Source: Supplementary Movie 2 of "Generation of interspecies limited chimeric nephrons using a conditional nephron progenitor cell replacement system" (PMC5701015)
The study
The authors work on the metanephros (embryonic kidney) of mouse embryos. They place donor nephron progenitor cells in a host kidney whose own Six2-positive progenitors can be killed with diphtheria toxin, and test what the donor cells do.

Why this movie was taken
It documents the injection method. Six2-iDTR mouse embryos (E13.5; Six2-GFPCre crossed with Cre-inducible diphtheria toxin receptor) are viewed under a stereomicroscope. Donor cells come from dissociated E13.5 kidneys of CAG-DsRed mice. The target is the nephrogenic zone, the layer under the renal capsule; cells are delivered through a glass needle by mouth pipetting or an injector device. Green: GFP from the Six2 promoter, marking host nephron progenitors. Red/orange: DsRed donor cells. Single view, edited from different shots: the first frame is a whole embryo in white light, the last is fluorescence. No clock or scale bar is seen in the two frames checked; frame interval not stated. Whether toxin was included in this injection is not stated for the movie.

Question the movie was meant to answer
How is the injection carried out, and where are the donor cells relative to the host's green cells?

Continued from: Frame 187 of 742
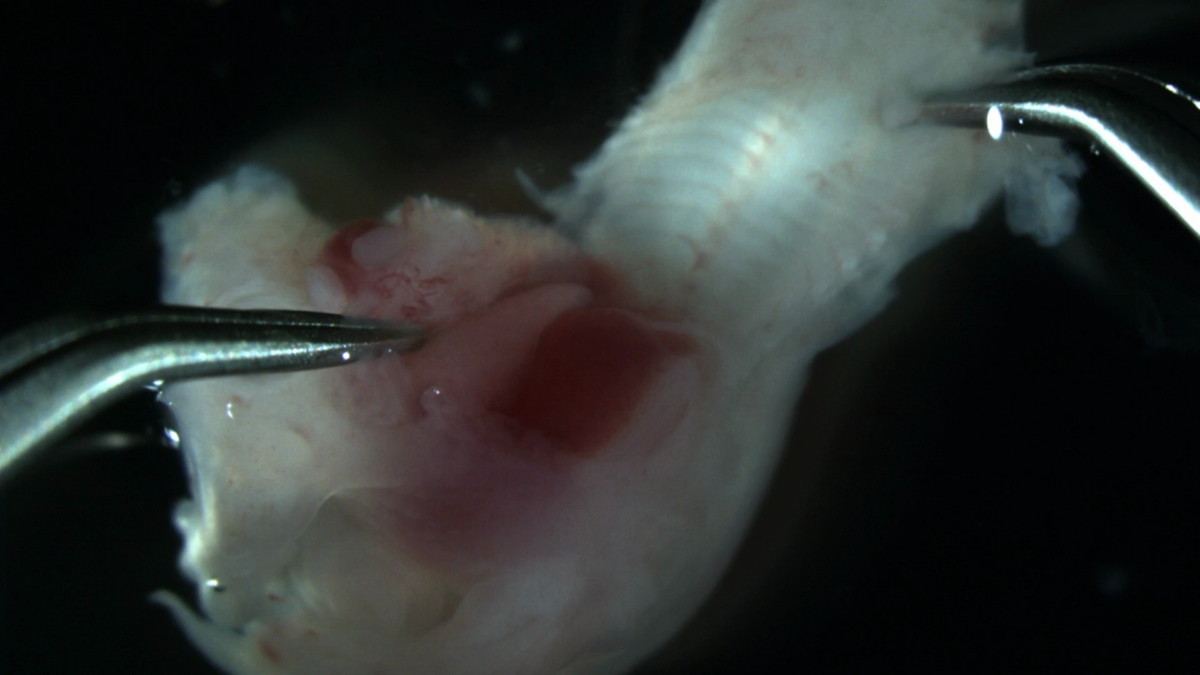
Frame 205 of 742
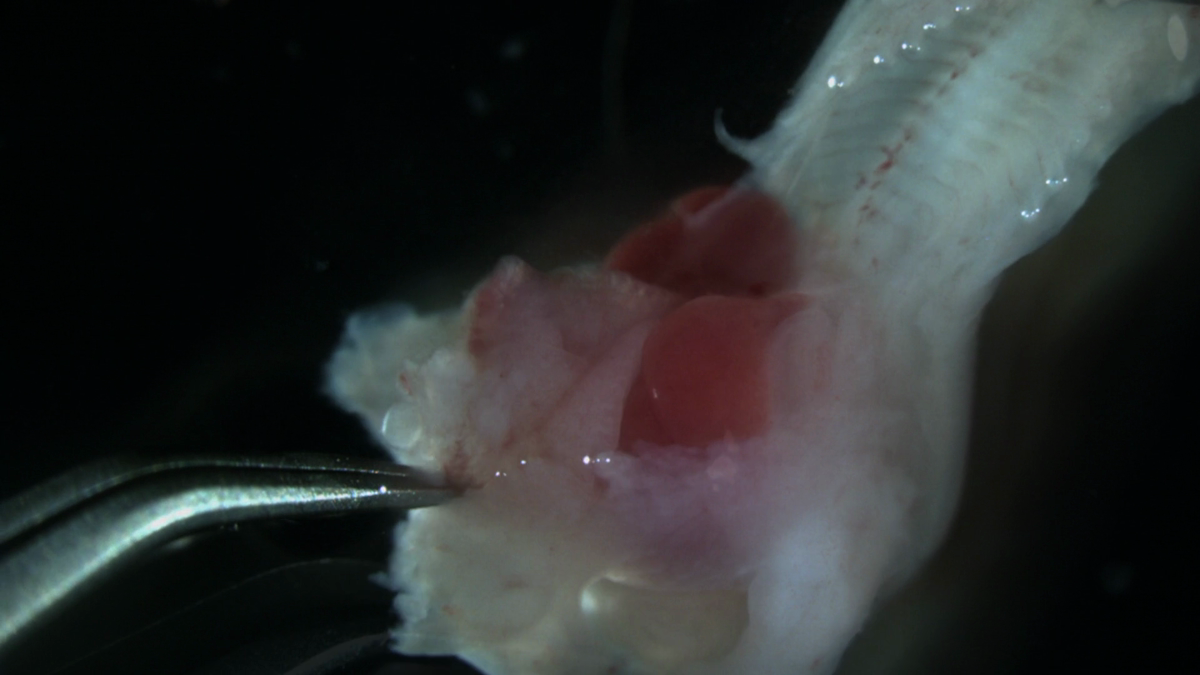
The host's organs are separating further from the dorsal body wall, and liver is the main tissue uncovered. As the two sides are drawn apart, a second dark red lobe emerges at the junction and the first becomes a smooth, sharply edged dome. Two rounded lobes fit liver, whose red comes from haemoglobin in the blood cells it makes and carries. A thin pale sheet still runs onto the dome, possibly diaphragm. Most of this opening comes early, then the tissue pauses before a final shift.

The peeled wall now shows bars on both sides of a central row of blood spots, which settles that it is the thoracic back, with spine and ribs of both sides. The spots are probably paired-segment vessels torn or still filled where they left the aorta. The front wall notches inward at the forceps, so it may be tearing there.

The liver's tailward part stays covered, and the metanephroi behind it are not yet visible, nor are donor cells.

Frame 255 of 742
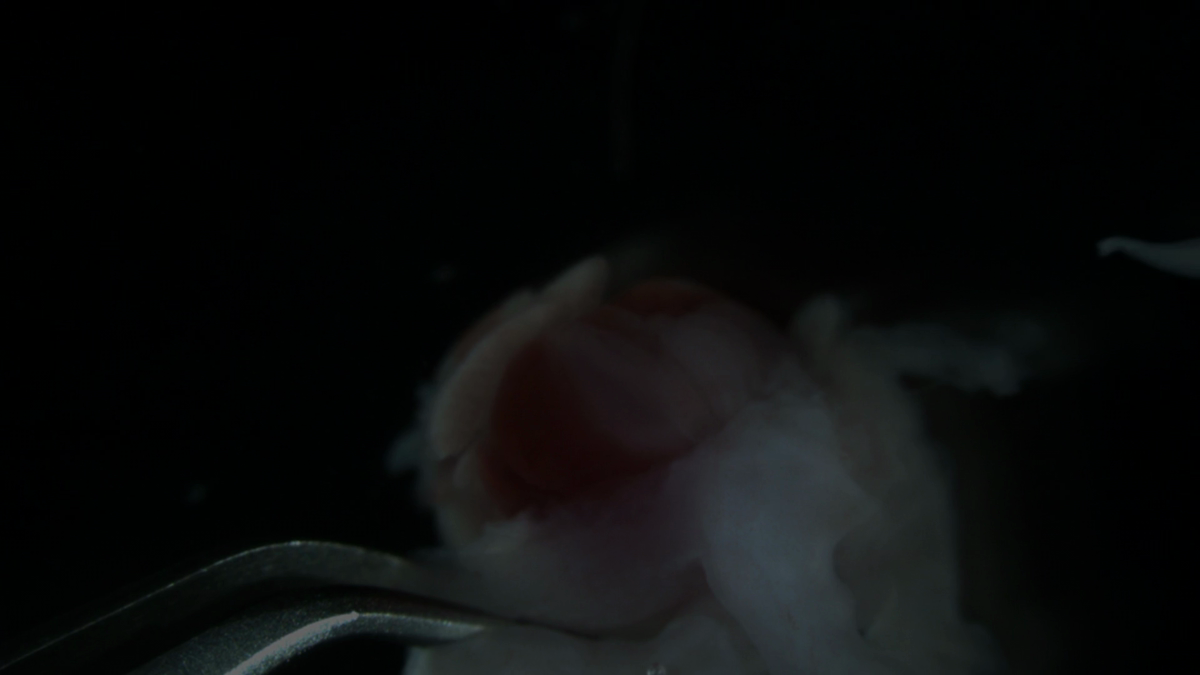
The host's thoracic back is being stripped from the hind trunk, leaving the liver with the visceral piece. Forceps grip the back just tailward of the ribs. A dark cleft opens between it and the liver, and the back is then drawn away quickly as a long smooth strip with a fine line along it, leaving wispy tissue stretched where it tore. The strip is probably dorsal wall with spine or spinal cord. It parts along loose mesenchyme; at E13.5 the vertebrae are still cartilage or its precursor, so nothing rigid resists.

A small pale oval body appears in the cleft and stays with the visceral side. It lies in the right general region for a retroperitoneal organ, but lung or gut tissue, adrenal or gonad are as likely as metanephros. The smooth pale lobe beside the liver is probably hindlimb, so the kidneys should lie between the two. Shots overlap early and the final dimming is a fade, so neither is a tissue change. No Six2-GFP or DsRed cells are visible.

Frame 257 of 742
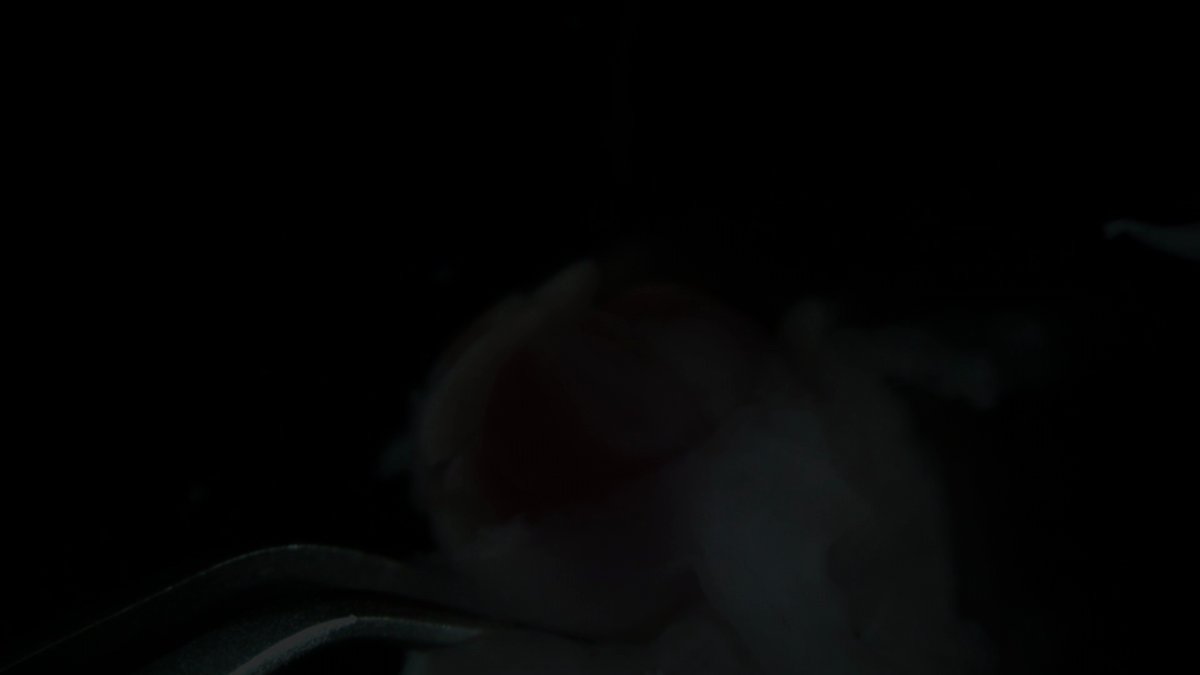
The host tissue does not change over these two frames. The shot is fading out, so the liver's lost redness is not blood draining away, and the liver, the torn back edge and the forceps all hold their positions.

The tissue left at the end of this step does help place the organs. A rounded, translucent, pale pink organ lies against the liver, covering part of it and reaching toward the lobe that is probably hindlimb. It looks broad relative to the exposed liver, which suits stomach or another part of the gut, or perhaps lung, better than an E13.5 metanephros, a much smaller organ at this stage. That makes a kidney reading of the pale body in the cleft less likely if it is part of this organ, though the outlines are too soft to be sure.

The metanephroi are therefore probably still covered, and neither Six2-driven GFP nor DsRed donor cells can be seen.

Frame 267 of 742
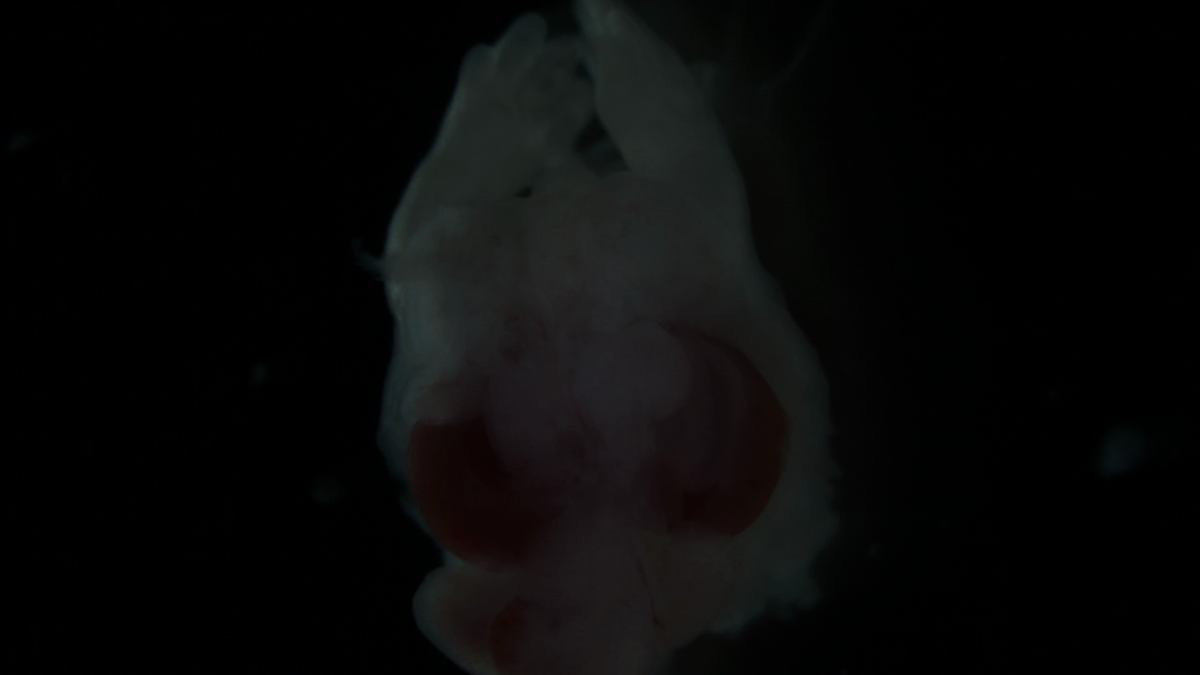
The host's hind trunk now lies with its organs exposed in bilateral order, after repositioning and probably more dissection between shots. Two paddles with digits mark the hindlimbs at the tail end, and a dark red liver lobe flanks the midline on each side. With the back apparently stripped away, this is most likely the dorsal face, the side on which retroperitoneal organs lie.

Two pale, rounded bodies sit beside the midline against the liver, one sharply outlined, its partner fainter. Pairing, position and modest size make them the best kidney candidates so far, so my view that the metanephroi were still covered may no longer hold. Adrenals or gonads are also paired here, and a broader translucent area over one liver lobe could be stomach. The smaller lobe toward the head end, with red tissue beside it, is probably lung with heart or a large vessel.

The shot is dim, probably fading in, and shows no distinct Six2-GFP or DsRed signal, so organ identity still rests on anatomy.

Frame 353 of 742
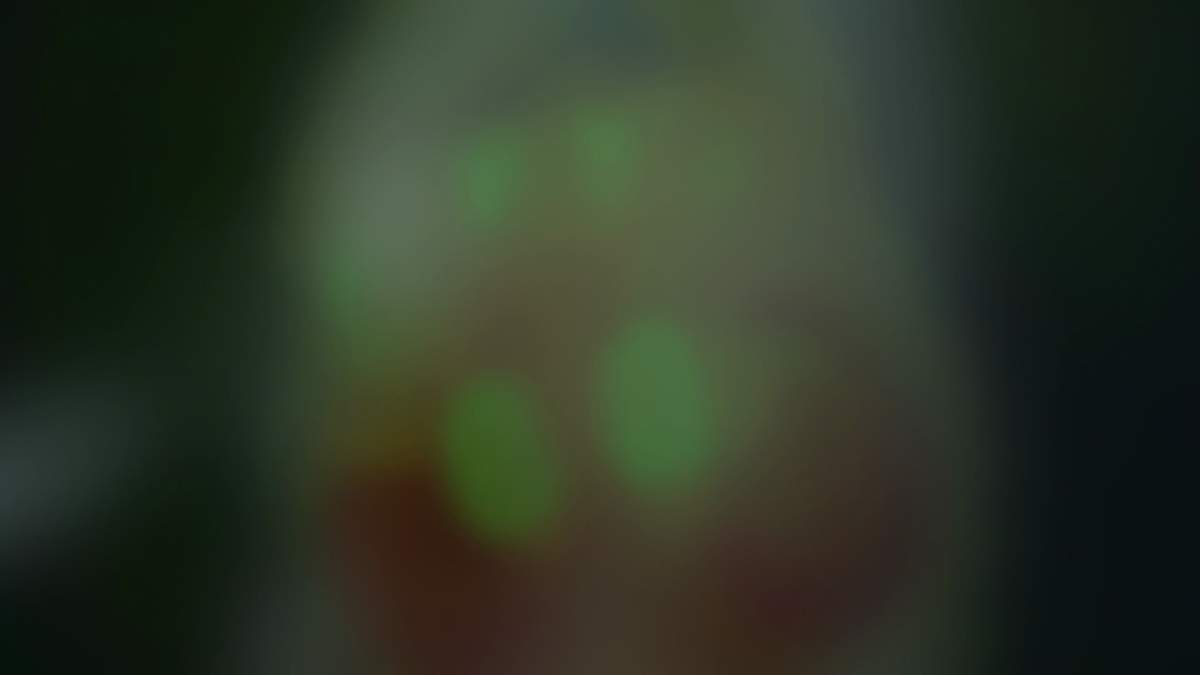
The host's metanephroi are now identified by their own progenitors: under fluorescence, Six2-driven GFP lights two ovals, one on each side of the midline and near the liver. Each carries a fine bright mesh with darker gaps. This fits progenitor caps packed over many ureteric bud tips just beneath the capsule, with bud and stroma unlabelled between them, so the target niche has survived the dissection. The signal appears because the illumination changed, not because Six2 came on.

Both pale bodies I proposed as kidneys coincide with a GFP oval. The sharply outlined one is mostly kidney, but its lateral part is GFP-poor and so is a separate organ, perhaps gonad or part of the gut. The broad translucent organ over the liver on that side is probably stomach, which lies on the left, and this supports a dorsal view. The other kidney, nearer the head, is then the right one.

Paired tapered patches near the hindlimb bases and another on one flank are probably Six2-expressing connective-tissue mesenchyme. The final blur is a shot transition; no DsRed donor cells are visible.

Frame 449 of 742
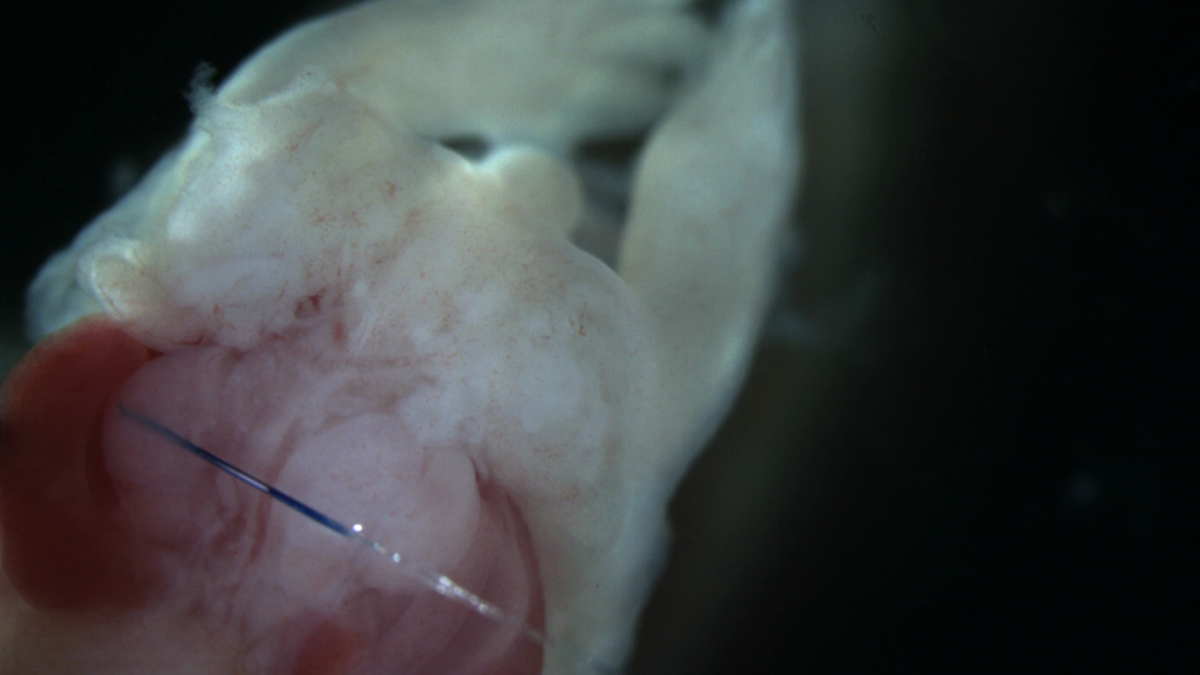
The host's nephrogenic zone is now being reached by the glass needle. White light shows two pale, rounded kidneys where Six2-driven GFP marked the progenitors, and confirms a separate lobe lateral to one of them. The needle comes from that kidney's side of the trunk, at first skirting its headward end, and its tip rests at the medial part of the opposite kidney, the one nearer the head. There the glass stays dark and sharp almost to its tip, so it is at the surface or only just entering, and it advances slightly relative to the organ.

After a change of shot the needle lies over the first kidney and its tip is close to the lateral rim of the target, moving together with the tissue. Most of the length within the organ now looks faint, as if veiled by translucent tissue, so the glass has entered and passed across much of the kidney's width. Remaining visible suggests a shallow path beneath the capsule, where the progenitor caps sit, but depth cannot be measured and the ureteric tree may not be wholly spared.

The needle holds a dark column, possibly dyed fluid, though glass optics could contribute. No swelling or outflow is clear, and white light cannot identify DsRed donor cells, so delivery is not yet shown.

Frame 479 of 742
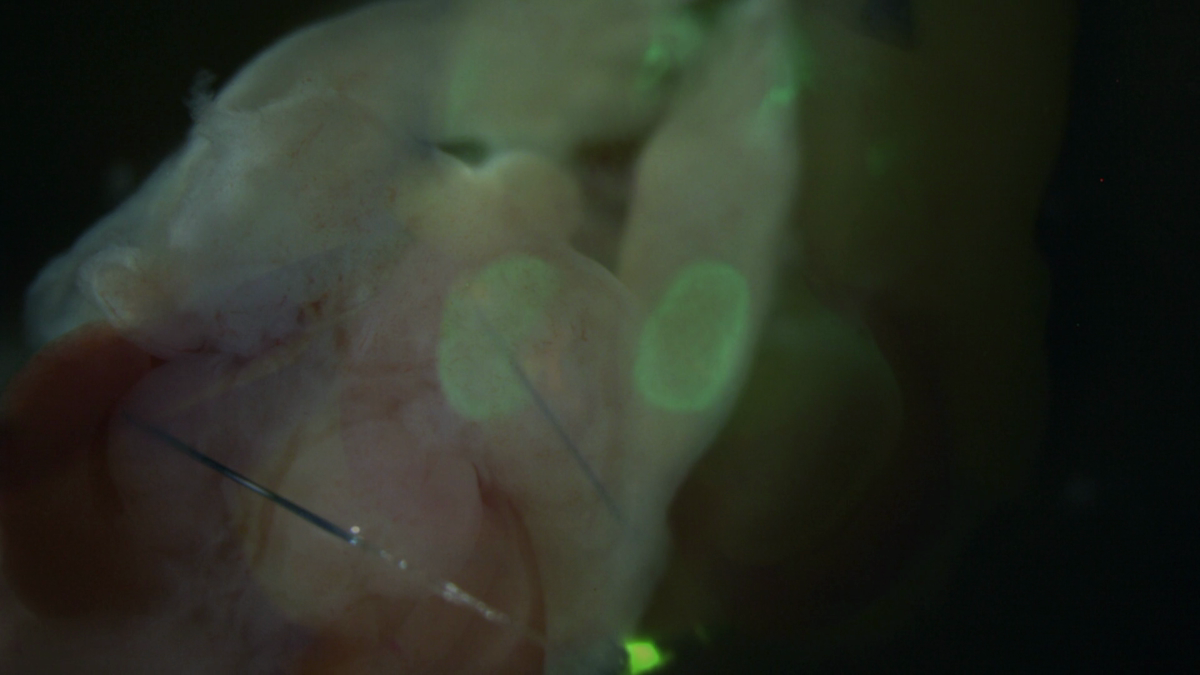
The host's Six2-positive progenitors become visible again alongside a needle, because the white-light shot dissolves into a fluorescence shot, not because GFP expression rises. Until the dissolve, the injected kidney and needle stay essentially still, with no swelling or leak.

In the new shot, GFP marks two oval kidneys. One has a brighter rim around a dimmer centre, as expected if progenitors form a shell beneath the capsule and are seen in greater depth edge-on. The other kidney is crossed by a second image of the needle, whose tip overlaps its GFP-positive area. GFP looks weaker on the side where the needle enters; the needle, kidney tilt or the overlapping shot could explain this, so it does not show progenitor loss.

A faint orange tint near the needle cannot yet be assigned to DsRed donor cells, since blood-tinted tissue from the fading shot shows through. The tip's overlap with the GFP supports targeting of the nephrogenic zone but not its exact depth. GFP near the limbs again fits connective-tissue mesenchyme.

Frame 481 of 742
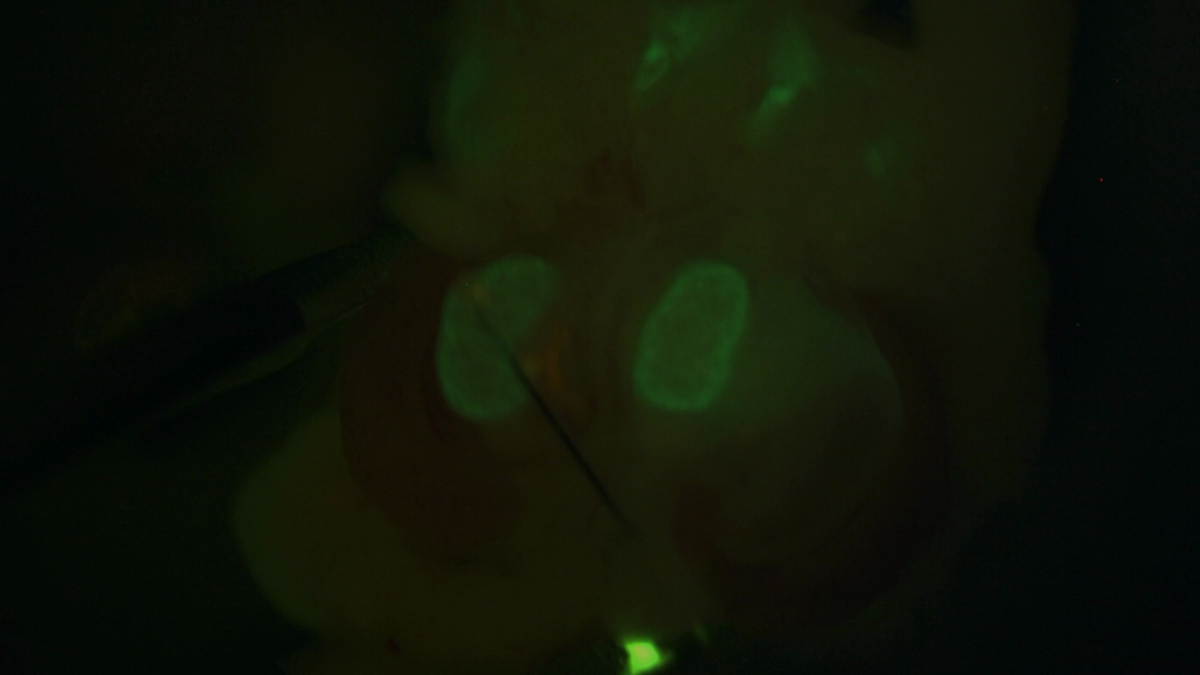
DsRed donor cells are now probably present in the host kidney: once the white-light shot has gone, a small donor-like spot remains at the needle tip, inside the Six2-GFP area near the kidney's lateral, tailward rim. Liver and blood look only dull dark red in this light, so the tint I left unassigned is unlikely to be blood, though some autofluorescence is possible. The cells were already there when this shot emerged, so their release is not seen.

A larger DsRed patch lies by the medial edge, where the needle crosses into the kidney. It may be donor cells that leaked or were left by an earlier pass. GFP is missing there, while the opposite kidney keeps a complete oval. This kidney's medial edge was already indented in the view without a needle, so the progenitor-poor hilum, tilted further into view, probably explains much of the gap, without progenitor death.

The bright GFP rim persists around the rest of the injected kidney, so the progenitor shell looks largely intact. The needle's dark outline fades toward its tip within the GFP area, so GFP-bearing tissue probably lies over the glass. That places the tip inside the organ rather than on it, but its exact depth remains unknown.

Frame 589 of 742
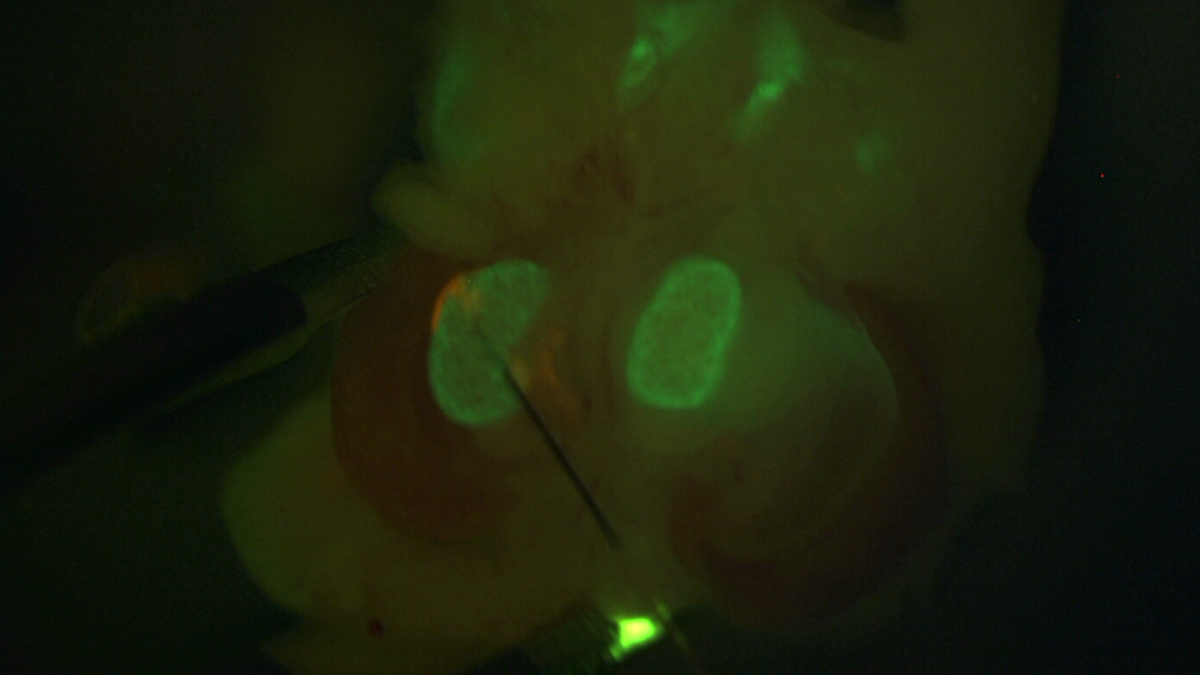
DsRed donor cells are now being delivered into the host kidney. The small spot at the needle tip first reaches the lateral, tailward rim, then lengthens into a crescent along it, from about a tenth to about two-fifths of the kidney's length. This growth supports the donor-cell reading, but it comes in three jumps between held views, so the flow itself is not seen. The crescent follows the organ's contour instead of dispersing outward, so the cells are probably spreading beneath the capsule, where loose tissue yields to injected fluid. In neonatal mouse kidneys, cells injected under the capsule likewise spread over the surface (PMC10613230). A thin film outside the capsule could look similar from above.

The patch by the medial edge barely changes until a small rise in the last view, so it is probably from an earlier pass or leak, not mainly fed by this injection.

Host GFP persists beside and partly beneath the donor signal, so the cells lie against, or overlap, the progenitor shell. Its mesh sharpens late with focus. The needle within the kidney now looks fainter, either veiled by overlying tissue or partly withdrawn. This is placement by fluid flow; it shows neither migration nor integration into the caps.

